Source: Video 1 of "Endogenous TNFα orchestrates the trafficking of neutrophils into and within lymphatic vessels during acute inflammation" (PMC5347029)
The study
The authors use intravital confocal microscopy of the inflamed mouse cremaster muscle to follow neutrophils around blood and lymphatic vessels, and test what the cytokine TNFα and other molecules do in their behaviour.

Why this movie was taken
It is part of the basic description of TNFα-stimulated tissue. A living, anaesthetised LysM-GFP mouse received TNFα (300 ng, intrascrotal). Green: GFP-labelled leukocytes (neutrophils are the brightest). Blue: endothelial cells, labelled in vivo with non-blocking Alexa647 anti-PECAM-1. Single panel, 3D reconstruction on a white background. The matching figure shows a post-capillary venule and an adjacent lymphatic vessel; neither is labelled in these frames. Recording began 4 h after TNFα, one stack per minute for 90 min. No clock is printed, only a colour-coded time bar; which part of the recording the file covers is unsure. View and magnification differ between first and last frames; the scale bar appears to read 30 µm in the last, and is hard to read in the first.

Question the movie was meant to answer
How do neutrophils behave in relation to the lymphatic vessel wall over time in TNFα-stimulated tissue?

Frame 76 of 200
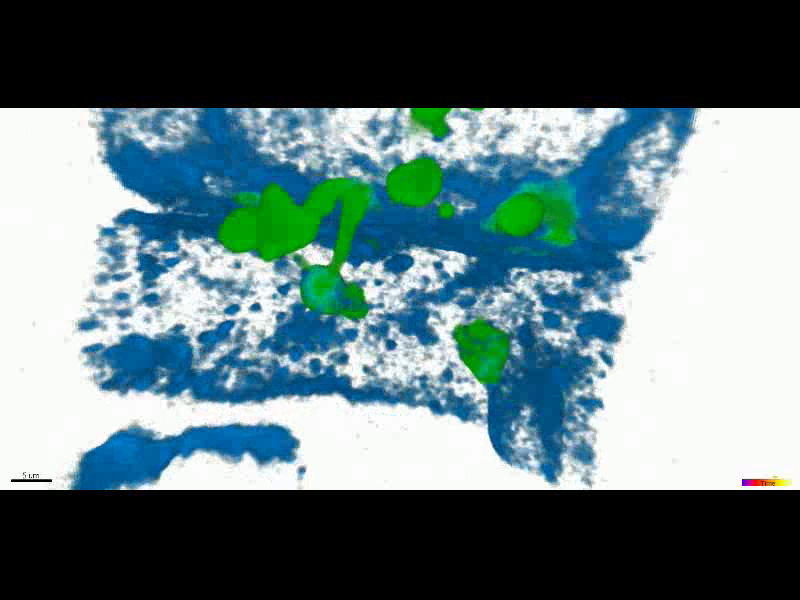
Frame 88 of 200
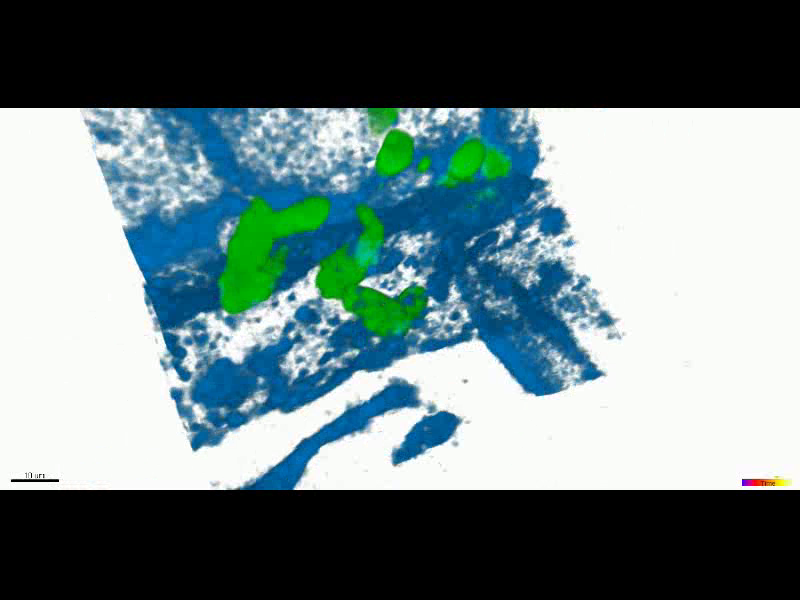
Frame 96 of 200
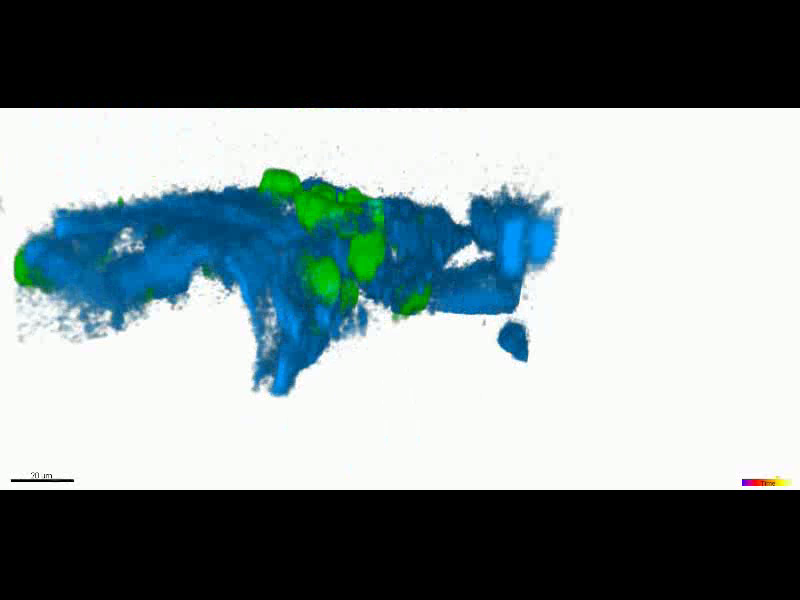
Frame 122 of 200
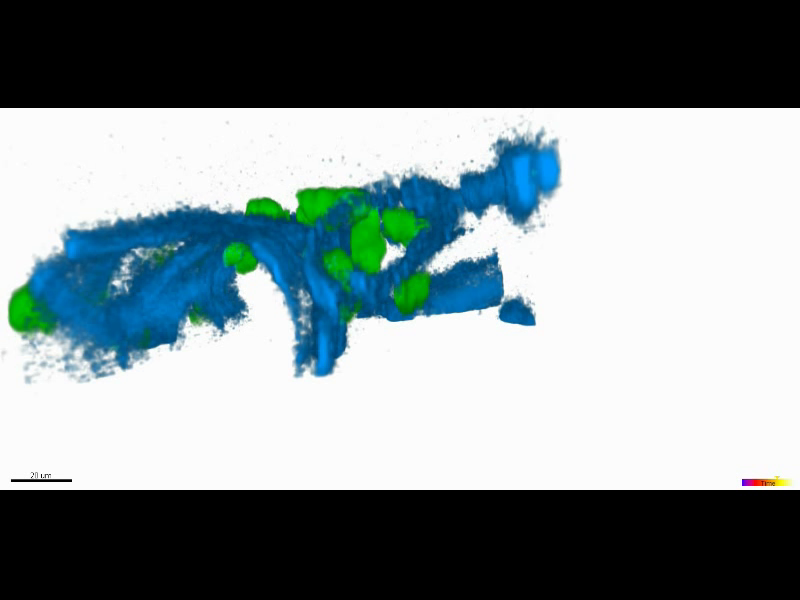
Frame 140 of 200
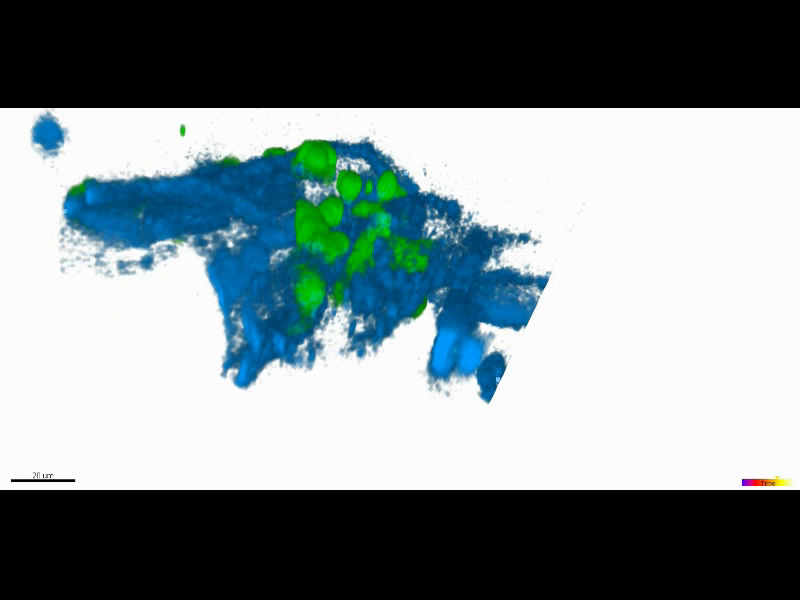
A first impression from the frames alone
A fixed GFP–PECAM-1 patch marks the apparent entry point and holds the neutrophil's rear. Seen: combined signal appears first at the front of the crossing cell, then sits between its unveiled tail and speckled body. It stays on the same part of the cell through much of the turn. When time resumes it keeps within about 2 µm for roughly nine minutes while a long strand reaches across the vessel, and it is gone by frame 164. Established: PECAM-1 takes part in leukocyte transmigration and is present on both neutrophils and endothelium. Inference: this could be a lymphatic passage ring, a cap of the neutrophil's own PECAM-1 at a retained rear, or endothelial membrane held by the cell. A rear anchored for this long during lymphatic entry would be unusual. The background does not predict it.

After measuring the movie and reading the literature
Blended-colour spot stays where neutrophils cross lymphatic wall
In one movie, a spot where neutrophil and vessel-wall colours blend stays at one place on a lymphatic wall for about 12-14 minutes while a white cell crosses, but a second cell reaches the spot part-way through, so a single neutrophil held by its tail is not shown.

What could not be tested comes first. The movie is a rendered 3D view, so raw sections that would show a ring or pore are unavailable, and there is one crossing in one movie. The two other movies opened cannot test a repeat.

A neutrophil entering a lymphatic vessel must press on the endothelium, cross it and pull its rear through. The first reader saw a blue-green spot there and proposed that it holds the rear.

The spot is real and nearly fixed. With frames aligned on PECAM-1 and green masked, it is present in 14 of 14 sampled steps from f68 to f160, within 2.7 um of one wall position (rms 1.36 um). That is 12-14 min, since the time marker is still during the camera turn. It does drift 2-3 um after f152. It begins on the cell's front and later lies between an unveiled tail and a veiled body.

Is it only contact colour? Overlap colour is common: 35 of 43 large green objects summed over eight frames carry some, and a non-entering border region is teal in 17 of 17 steps. But a matched test went against the simplest form of this view. Over the lymphatic wall, 0.38 of GFP pixels at the site are teal against 0.13 elsewhere, and none of 105 control discs is as persistent. The site is therefore special. A cell spanning the wall would give this; so would locally enriched PECAM-1, whose probability I raised to 0.2. No ring or lasting accumulation is seen. A neutrophil PECAM-1 cap is less likely because the spot starts at the front.

One rear held throughout is not shown. At f154 a neighbouring cell merges over the site, and identities are lost at f156. The authors' sections show Cell 1 crossing at 0-5 min and Cell 2 at 14-18 min, which suggests the late strand is a second cell (inference). Cell 2 is drawn at another part of the circumference, which weighs against a shared opening. A tail of the first cell seems to linger some 4-6 steps, near the reported 4.5 +/- 0.6 min.

Lingering rears are known: about 12 min at venular exit sites in the same tissue (PMC13694715); CD31 acts in uropod detachment (PMC10431918). What remains new is one fixed overlap patch at a lymphatic entry, with its cause untested. Raw sections at f68-164 would decide it.

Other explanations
1. Endothelial PECAM-1 ring or enriched passage structure (about 0.2, raised after). For: fixed, compact, clearly richer in teal than other GFP over the lymphatic wall; Fig. S1b shows lymphatic PECAM-1 is patchy, in flaps. Against: no ring or central hole resolved; no lasting blue accumulation after the cells leave. Needs raw sections; cannot be run here.
2. Cap of the neutrophil's own PECAM-1 at a retained uropod (about 0.1). For: CD31 is at the neutrophil uropod (PMC10431918); teal adjoins the tail from f76. Against: begins on the leading lobe, stays with the wall, and other tails are pure green. Needs PECAM-1-deficient leukocytes; cannot be run here.
3. Line-of-sight blending of colours separated in depth (about 0.05). Against: teal survives part of the rotation, f84-92 and f140-148; but it is hidden end-on, so this is not fully excluded.
Separate question, one rear anchored about 13 min: one cell about 0.25, two cells about 0.75.

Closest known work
Nearest: PMC13694715 (opened, passages). Same cremaster, TNF and Lyz2-EGFP neutrophils: wild-type cells stay attached about 12 min to the exit site on venules, longer without GPR84. Same: rear held at a breach site for minutes. Differs: blood vessel exit. Left as new: only a fixed GFP-PECAM-1 overlap at one lymphatic entry.
PMC10431918 (opened, passages): CD31 at the uropod aids detachment after leaving blood vessels; lymphatic entry not found in the passages.
PMC11294460 (opened, passages): dendritic cells cross lymphatic endothelium preferentially at multicellular junctions; its introduction says traces at a crossing point may guide later neutrophils. Differs: dendritic cells, culture and explants.
PMC11196655 (opened, passages): PECAM-1-labelled diapedesis sites in venules.
PMC6456621 (abstract only): neutrophil extravasation hotspots. PMC7888707 (abstract only): L-selectin co-clusters with PECAM-1 during transmigration.

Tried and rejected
Drift as the cause of fixity: rejected, wall correlation 0.90-0.96. Counting f96-148 as elapsed time: rejected, marker still. My own first view that the teal is no different from ordinary contact: not upheld, 0.38 against 0.13 and 0 of 105 control discs as persistent. Video 2 as a repeat: unusable, isosurface. First crop of time and scale bars missed the letterbox; redone. Searches for successive neutrophils at one lymphatic entry site and for preformed portals gave no direct match. Tests that cannot be run: raw optical sections, PECAM-1 chimaeras, VE-cadherin or LYVE-1 co-label.

